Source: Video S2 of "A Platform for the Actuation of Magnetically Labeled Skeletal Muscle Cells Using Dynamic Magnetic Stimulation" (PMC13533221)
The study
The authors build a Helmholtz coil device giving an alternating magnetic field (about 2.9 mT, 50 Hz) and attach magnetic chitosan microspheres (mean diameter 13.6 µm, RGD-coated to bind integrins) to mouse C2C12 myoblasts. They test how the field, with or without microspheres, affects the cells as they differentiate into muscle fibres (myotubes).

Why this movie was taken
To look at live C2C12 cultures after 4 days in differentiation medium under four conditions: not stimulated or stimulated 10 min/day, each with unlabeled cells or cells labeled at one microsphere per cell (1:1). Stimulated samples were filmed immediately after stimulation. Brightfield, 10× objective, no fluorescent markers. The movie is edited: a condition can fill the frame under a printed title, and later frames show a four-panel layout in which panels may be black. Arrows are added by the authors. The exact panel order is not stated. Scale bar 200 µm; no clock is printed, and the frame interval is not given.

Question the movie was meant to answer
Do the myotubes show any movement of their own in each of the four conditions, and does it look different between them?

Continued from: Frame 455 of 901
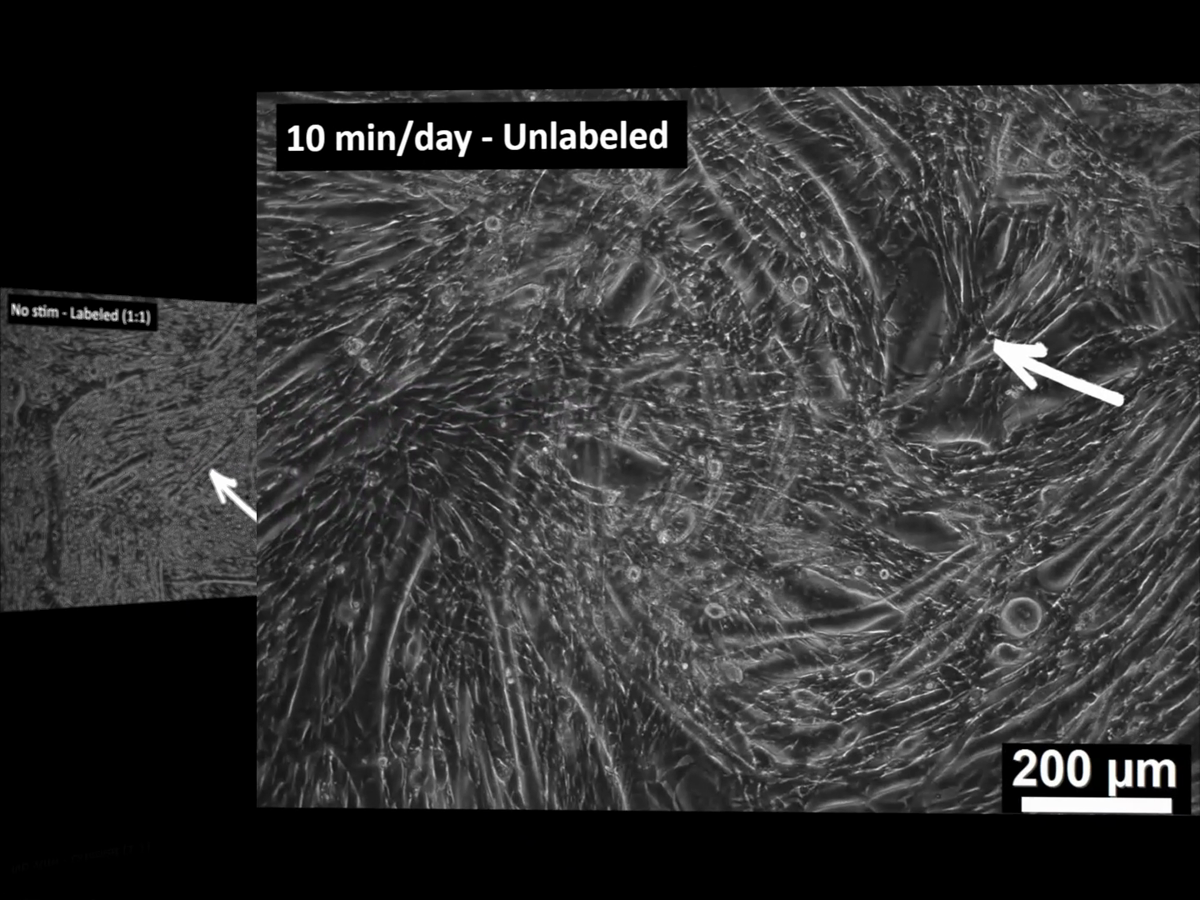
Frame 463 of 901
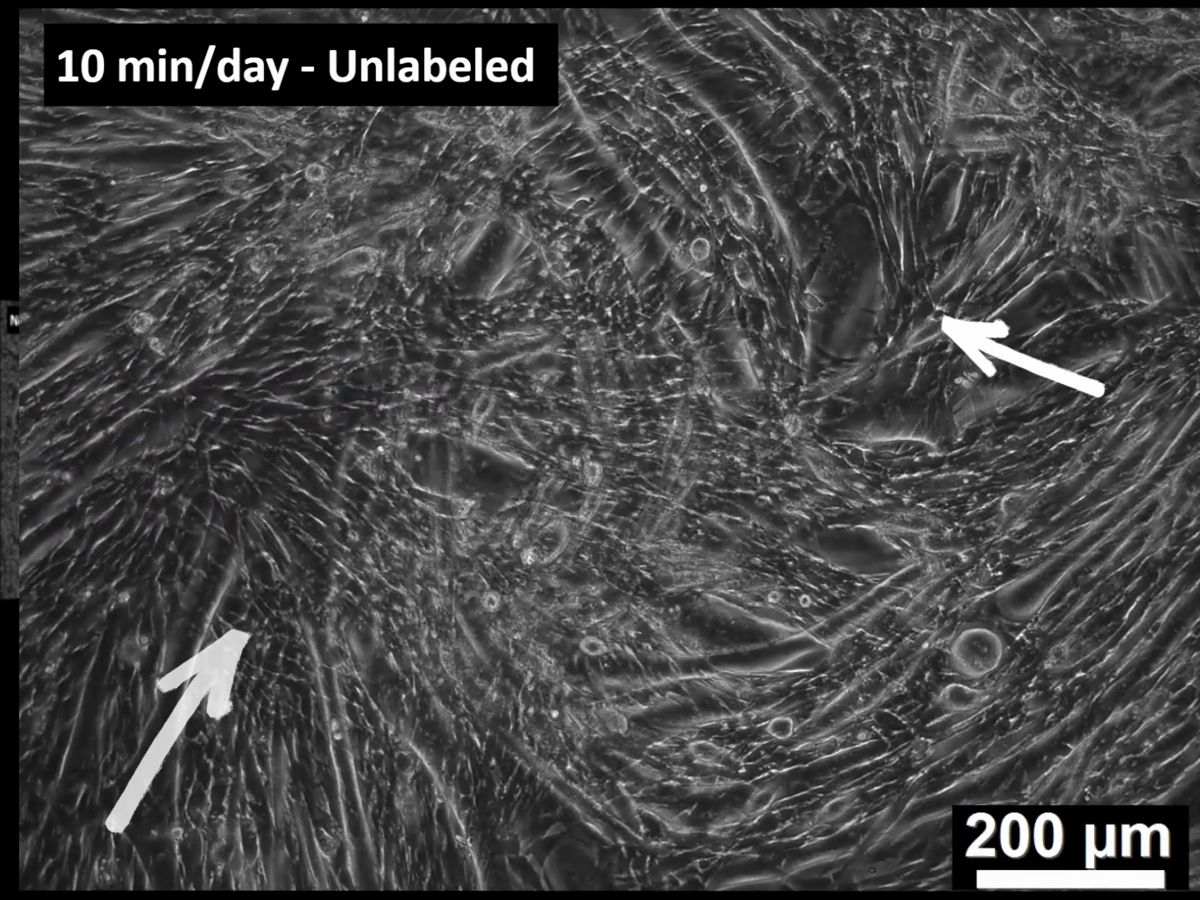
Any beat in the field-exposed, unlabeled myotubes cannot yet be separated from the picture's own growth over this short stretch. The thick tube below the fan focus and the slender cells around it keep their arrangement while editing finishes enlarging the culture, which rules out only a large, sustained shortening.

The authors now mark a second site, near this thick tube, where fine strands, probably thin cells or their processes, run across the main direction of the tubes. Its exact target is uncertain until the panel settles. Both marked places lie close to where cell orientations converge or fan out, so force from differently aligned cells probably meets there. They are about 800 µm apart, farther than any single tube that can be traced here. If both prove to move, that would suggest separate tubes firing, or force passed through the connected layer, rather than one myotube twitching. Two marks against one in the unstimulated cultures may hint at more activity after stimulation, but marks are not evidence of movement.

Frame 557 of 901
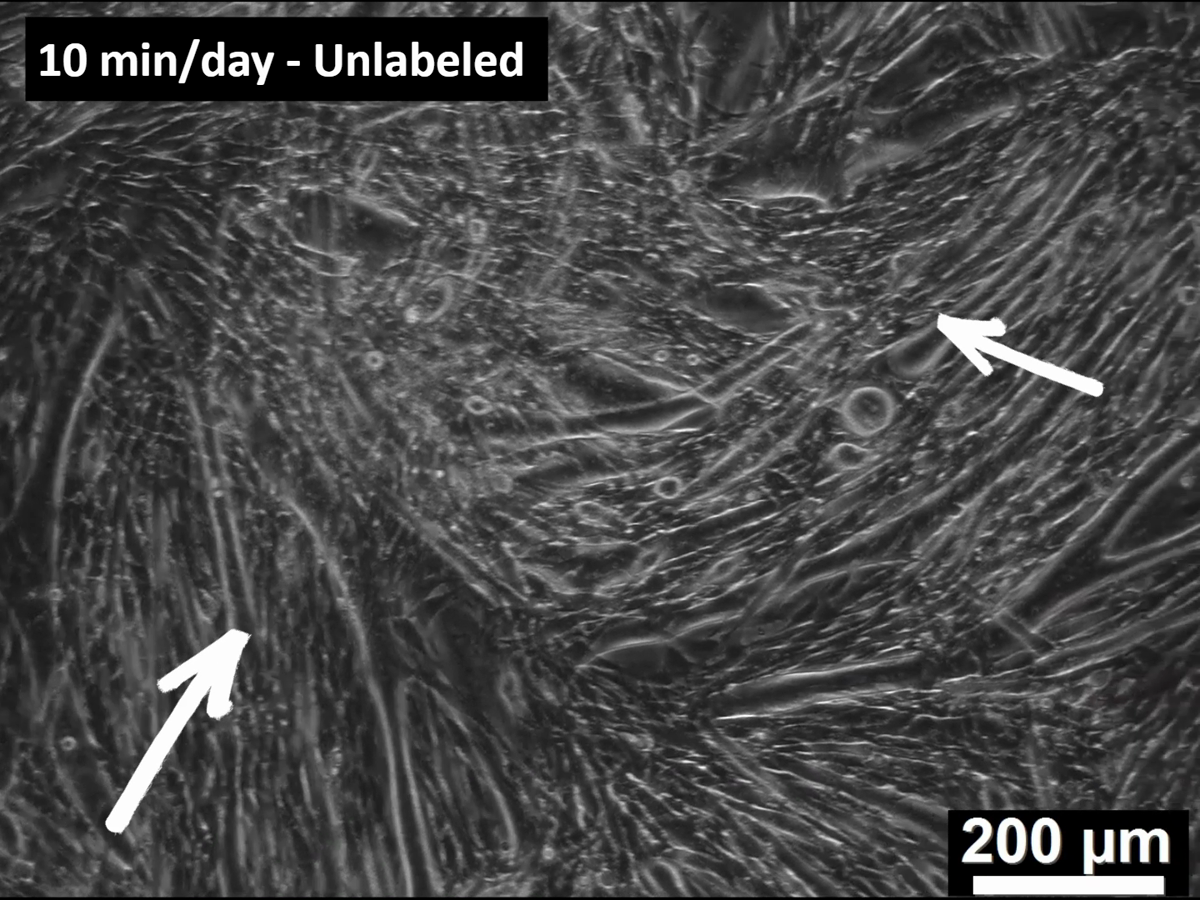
The field-exposed, unlabeled myotubes beat across much of the layer. Contractions recur roughly every 16–20 frames, six in all, and the last is still held at the end. In each, the tube running from the fan focus is drawn about 3.5 µm along its length, a neighbouring tube about 2 µm the opposite way, and tissue near the upper marked site about 2 µm sideways, then all return. Opposed pulls in neighbouring tubes mean that several tubes are shortening, not one dragging everything. They peak within about two frames of each other over more than 600 µm, so either excitation spreads between tubes, perhaps through gap junctions, or one group pulls the rest passively. About 15% of the layer moves by more than half a micrometre, against roughly 1% in both unstimulated cultures.

Separately, the whole layer slides about 280 µm in two moves, along different directions, while the large ringed body and its neighbours keep their spacing. That is the field of view being moved, and the beat continues on top of it. Because the arrows stay put while the cells pass beneath, they mark sites only in the opening view.

The newly visible region shows extensive myotube formation: one gently curved tube runs at least 400 µm, thick straight tubes leave another focus where orientations meet, and one tube appears to fork, through fusion at an angle or simple overlap.

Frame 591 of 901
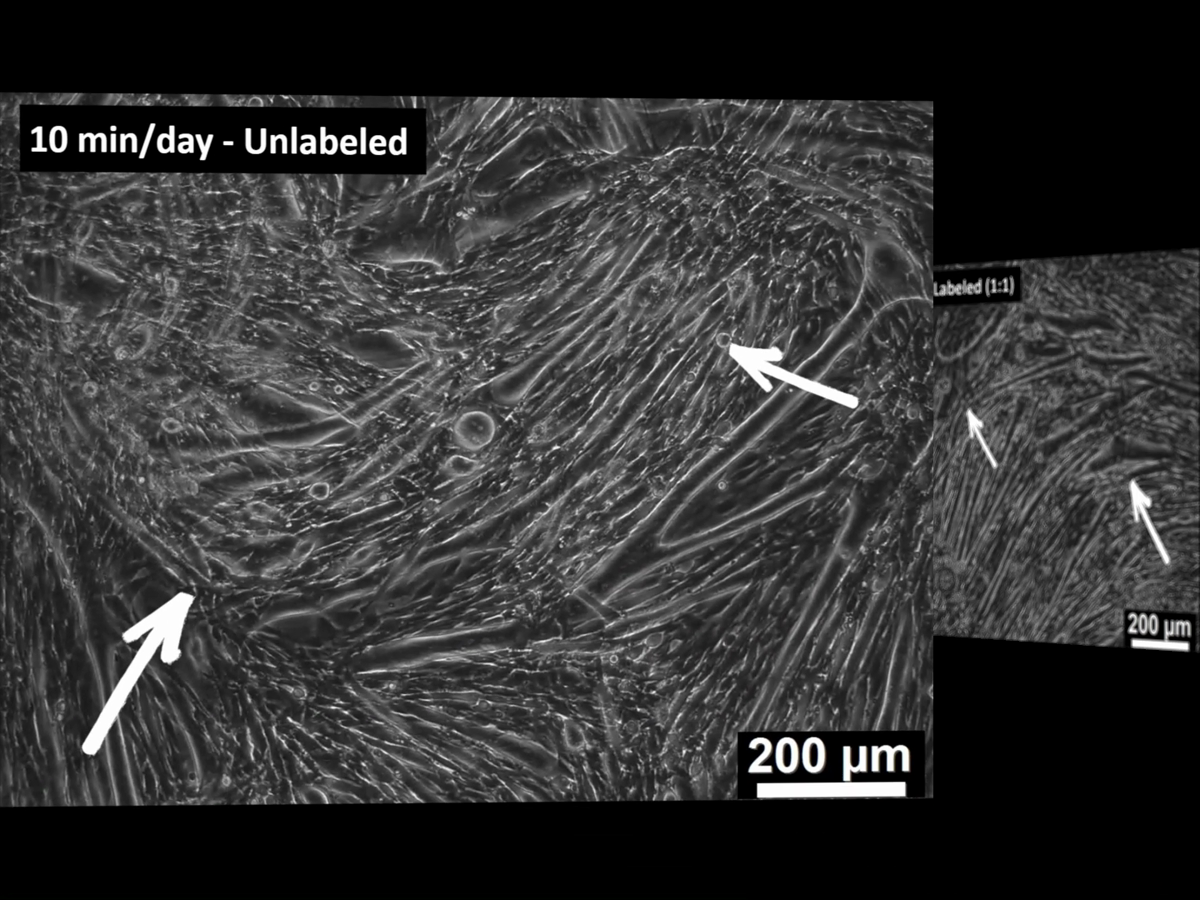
The field-exposed, unlabeled myotubes keep beating while the field of view moves. The tube by the fan focus, still pulled about 3.5 µm at the start, relaxes within about eight frames, and tissue beside the large ringed body, which had been drawn about 1 µm, returns and is then pulled again some 20–25 frames after the previous pull. The common slide of a further 260 µm or so, slowing to a near stop, leaves the ringed body and its smaller neighbour at the same spacing, so it is the view moving and not the sheet pulling.

The newly exposed region strengthens the evidence for fusion: one nearly straight myotube runs roughly 500 µm from the fork, and its far end appears to widen into a broad, curved-edged area. That continuity slightly favours flattened myotube over gap for similar areas seen earlier, though a thin cell or bare space spanned by tubes remains possible.

The last culture now appears, labeled 1:1 and, by elimination, stimulated. Its cells also form densely aligned, curving streams, so field plus microspheres has not prevented alignment. Here the field can act on integrin-bound cargo, but movement cannot be judged yet.

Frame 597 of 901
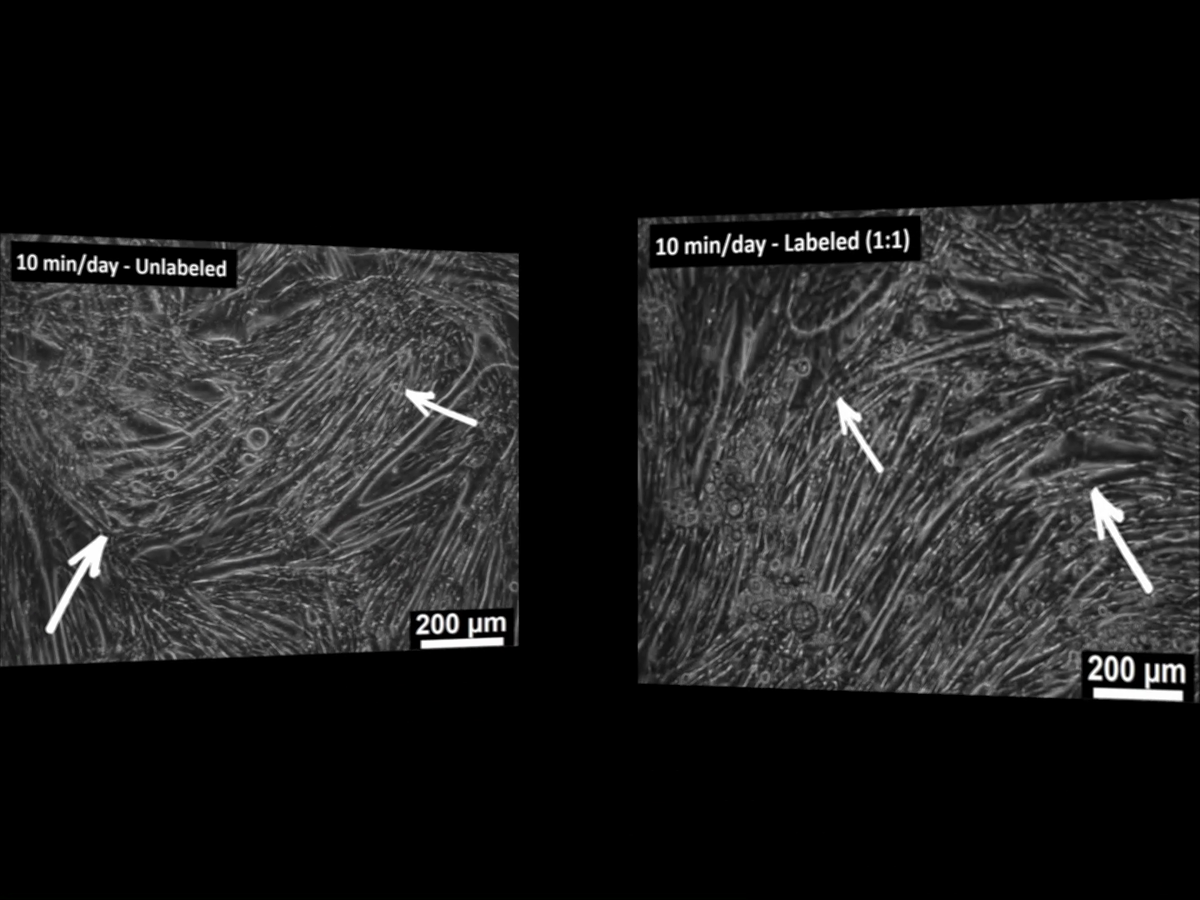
The cells given both field and microspheres, a pairing now confirmed by the title, have formed long, parallel, tube-like cells that curve together through the layer, so fusion has probably gone ahead here too. Many microspheres sit in two dense clusters, the larger spanning roughly 200 µm, rather than being scattered as in the unstimulated labeled culture. Magnetized spheres can attract one another, which might gather loosely held ones. Uneven seeding, or aligning cells pushing cargo aside, could produce the same pattern. One round body of about 60 µm in a cluster is too large for a typical microsphere and may be a compact clump or a swollen cell.

My earlier remark that the field pulls on the cargo needs refining: a Helmholtz coil's nearly uniform field would mainly twist spheres and make them interact, with little net pull.

Neither culture shows a contraction separable from the panels' movement, and spheres and tubes keep their relative places.

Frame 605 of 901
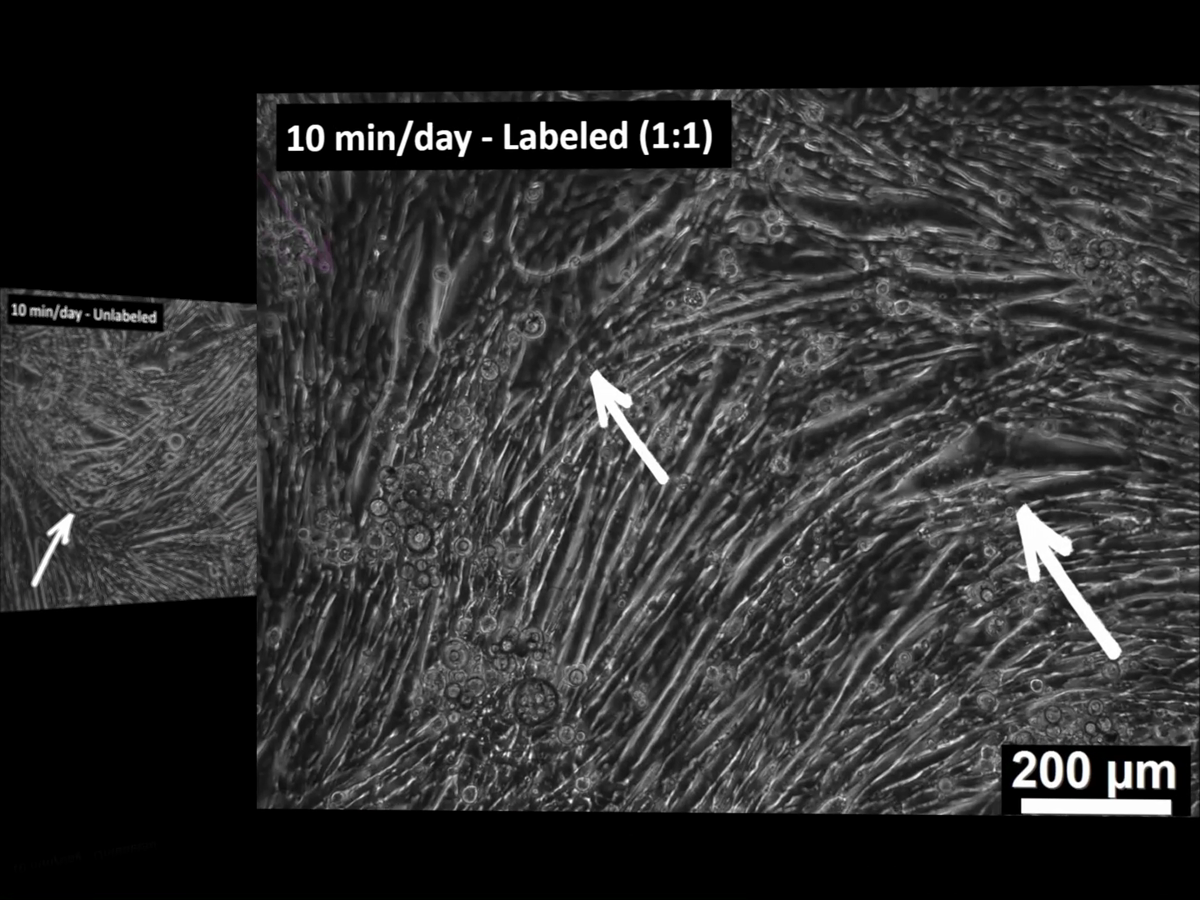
The cells given both field and microspheres have built a continuous, aligned layer around their cargo. Several thick tubes, roughly 200–300 µm long, run beside the sphere clusters, and the slender cells keep their direction right up to the clusters' edges. The clumped cargo therefore has not visibly disrupted alignment nearby, though it could still hinder fusion beneath it, where cells are hidden.

My earlier count of two clusters was too low: smaller groups lie across the layer. Such widespread clumping fits attraction between magnetized spheres, but also aggregation before seeding. The 60 µm body now shows one continuous rim, favouring an oversized sphere or swollen cell over a clump.

Beside the lower arrow, tubes border a smooth, tapering area resembling those in other cultures, so neither labeling nor the field seems needed to produce it.

Spheres and tubes keep their relative places while editing enlarges the panel, so contraction cannot yet be judged.

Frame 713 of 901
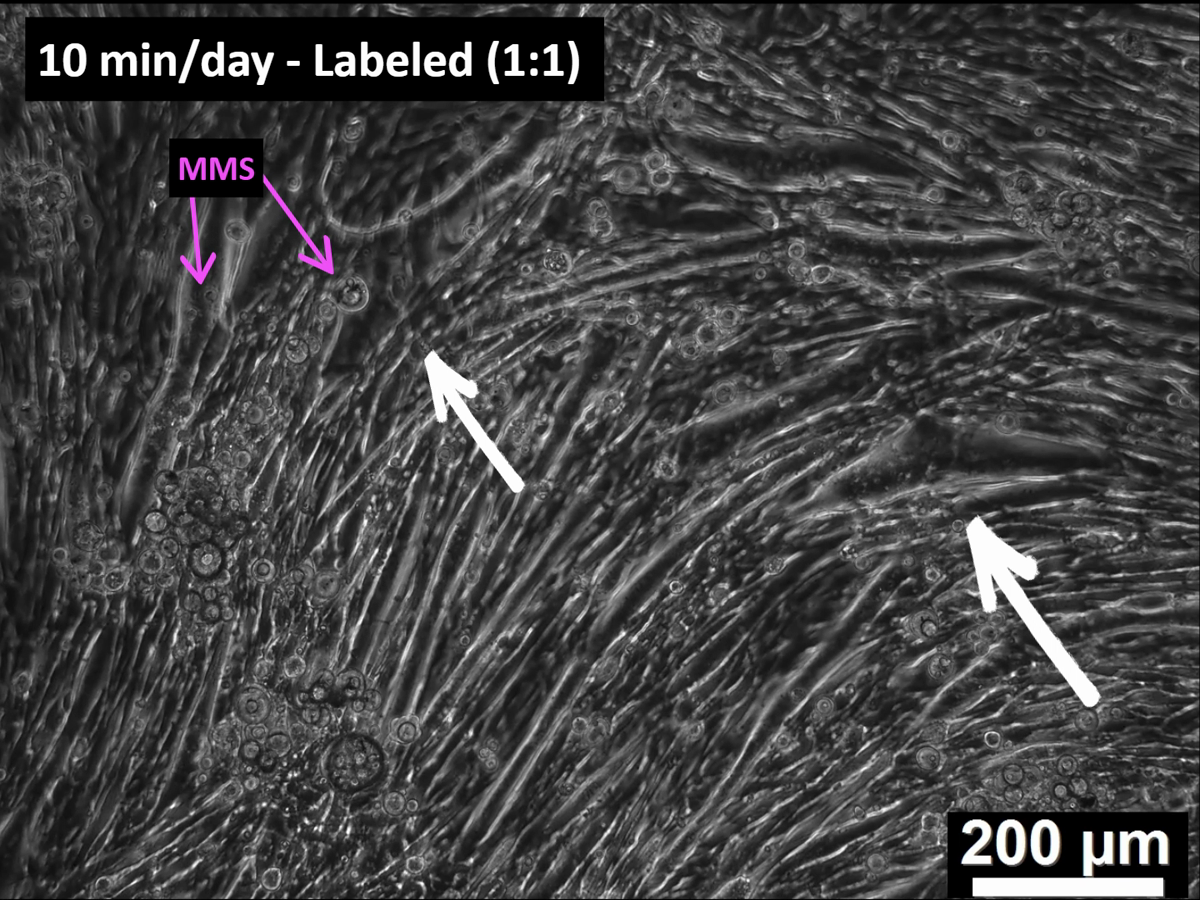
The myotubes given both field and microspheres contract together over much of the layer once the picture is steady. They beat every 20 frames or so, with five full contractions and a sixth starting. Beside the lower arrow, curved tubes are drawn about 3 µm along their length while tissue just beyond moves back toward them by nearly 1 µm, so the bundle shortens there. Near the upper arrow, about 600 µm away, tissue moves about 2 µm in the same rhythm, peaking within two frames. Such synchrony suggests spreading excitation, perhaps through gap junctions, or strong mechanical coupling. About 17% of the layer moves by more than half a micrometre, close to the field-exposed, unlabeled culture and far more than either unstimulated one. The field may have advanced maturation, but one chosen view per condition cannot establish that.

Filming followed stimulation, so the field was presumably off and could not twist the cargo; the pull probably comes from the cells' own calcium release and myosin. A labeled sphere near the upper arrow rides about 0.7 µm with each beat and returns, while much of the clustered cargo, lying off the active tubes, hardly moves.

The authors' MMS labels confirm microspheres beside the tubes, one about 30 µm across, which weakens my size argument against the 60 µm body being an oversized sphere. The smooth, tapering area by the lower arrow, roughly 300 µm long, carries fine granules and an internal seam, favouring flattened cells or a wide myotube over bare substrate.

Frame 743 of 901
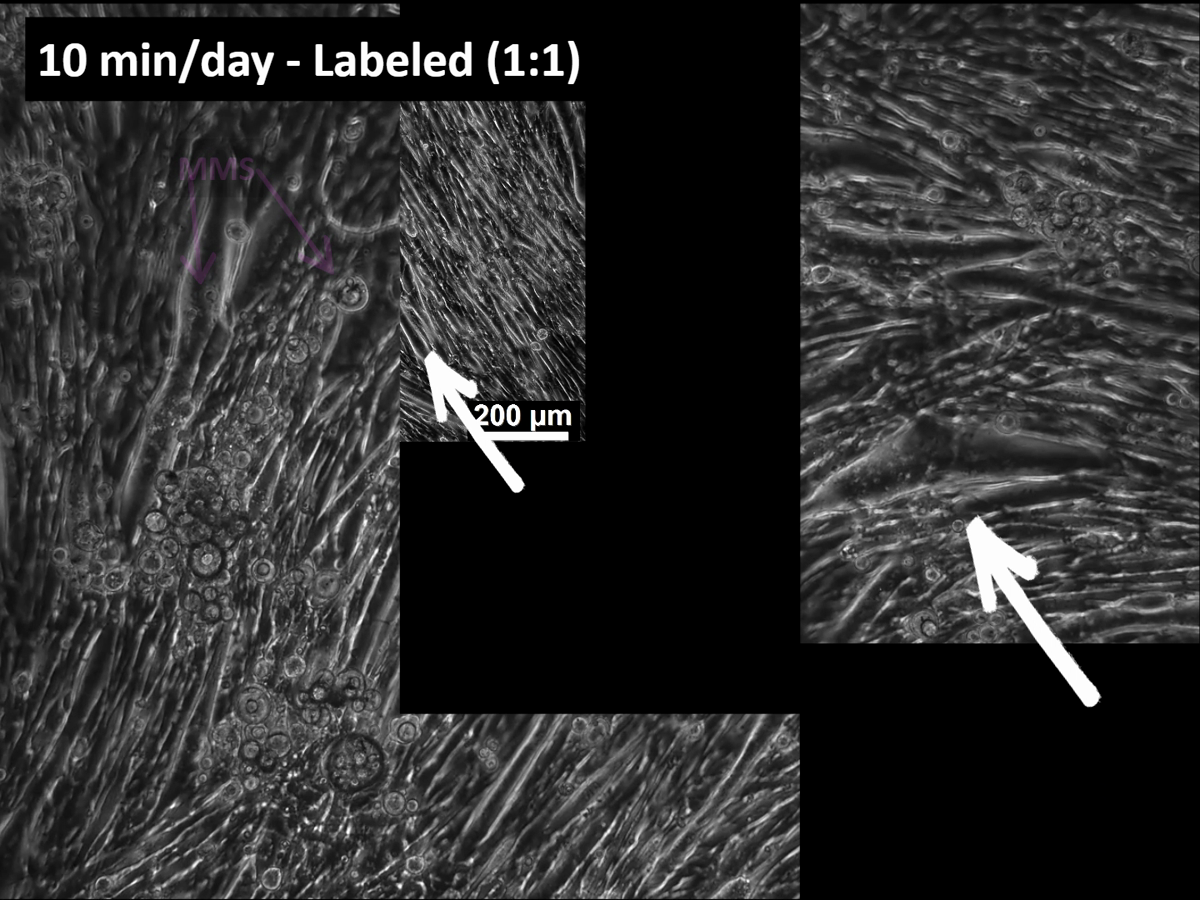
The myotubes given both field and microspheres give two more contractions, about 20 frames apart, before editing covers them. The curved tubes by the lower arrow are again drawn about 3.5 µm, and tissue near the upper arrow about 2 µm, with the same quick pull and slower release. The unchanged size and interval point to a stable pacemaker: some tubes probably depolarise regularly and load and empty their calcium store the same way each time, without tiring over this stretch. The tubes return fully between beats, so the anchorage stretches elastically and does not slip.

The sudden cut across the layer is the switch to a side-by-side layout, not detachment. Part of another culture appears in it at smaller scale: slender cells share one orientation over roughly 700 µm, with few round bodies, which suggests an unlabeled condition, though it carries no title yet. The white arrow lying over it belongs to the previous culture, so it marks nothing here.

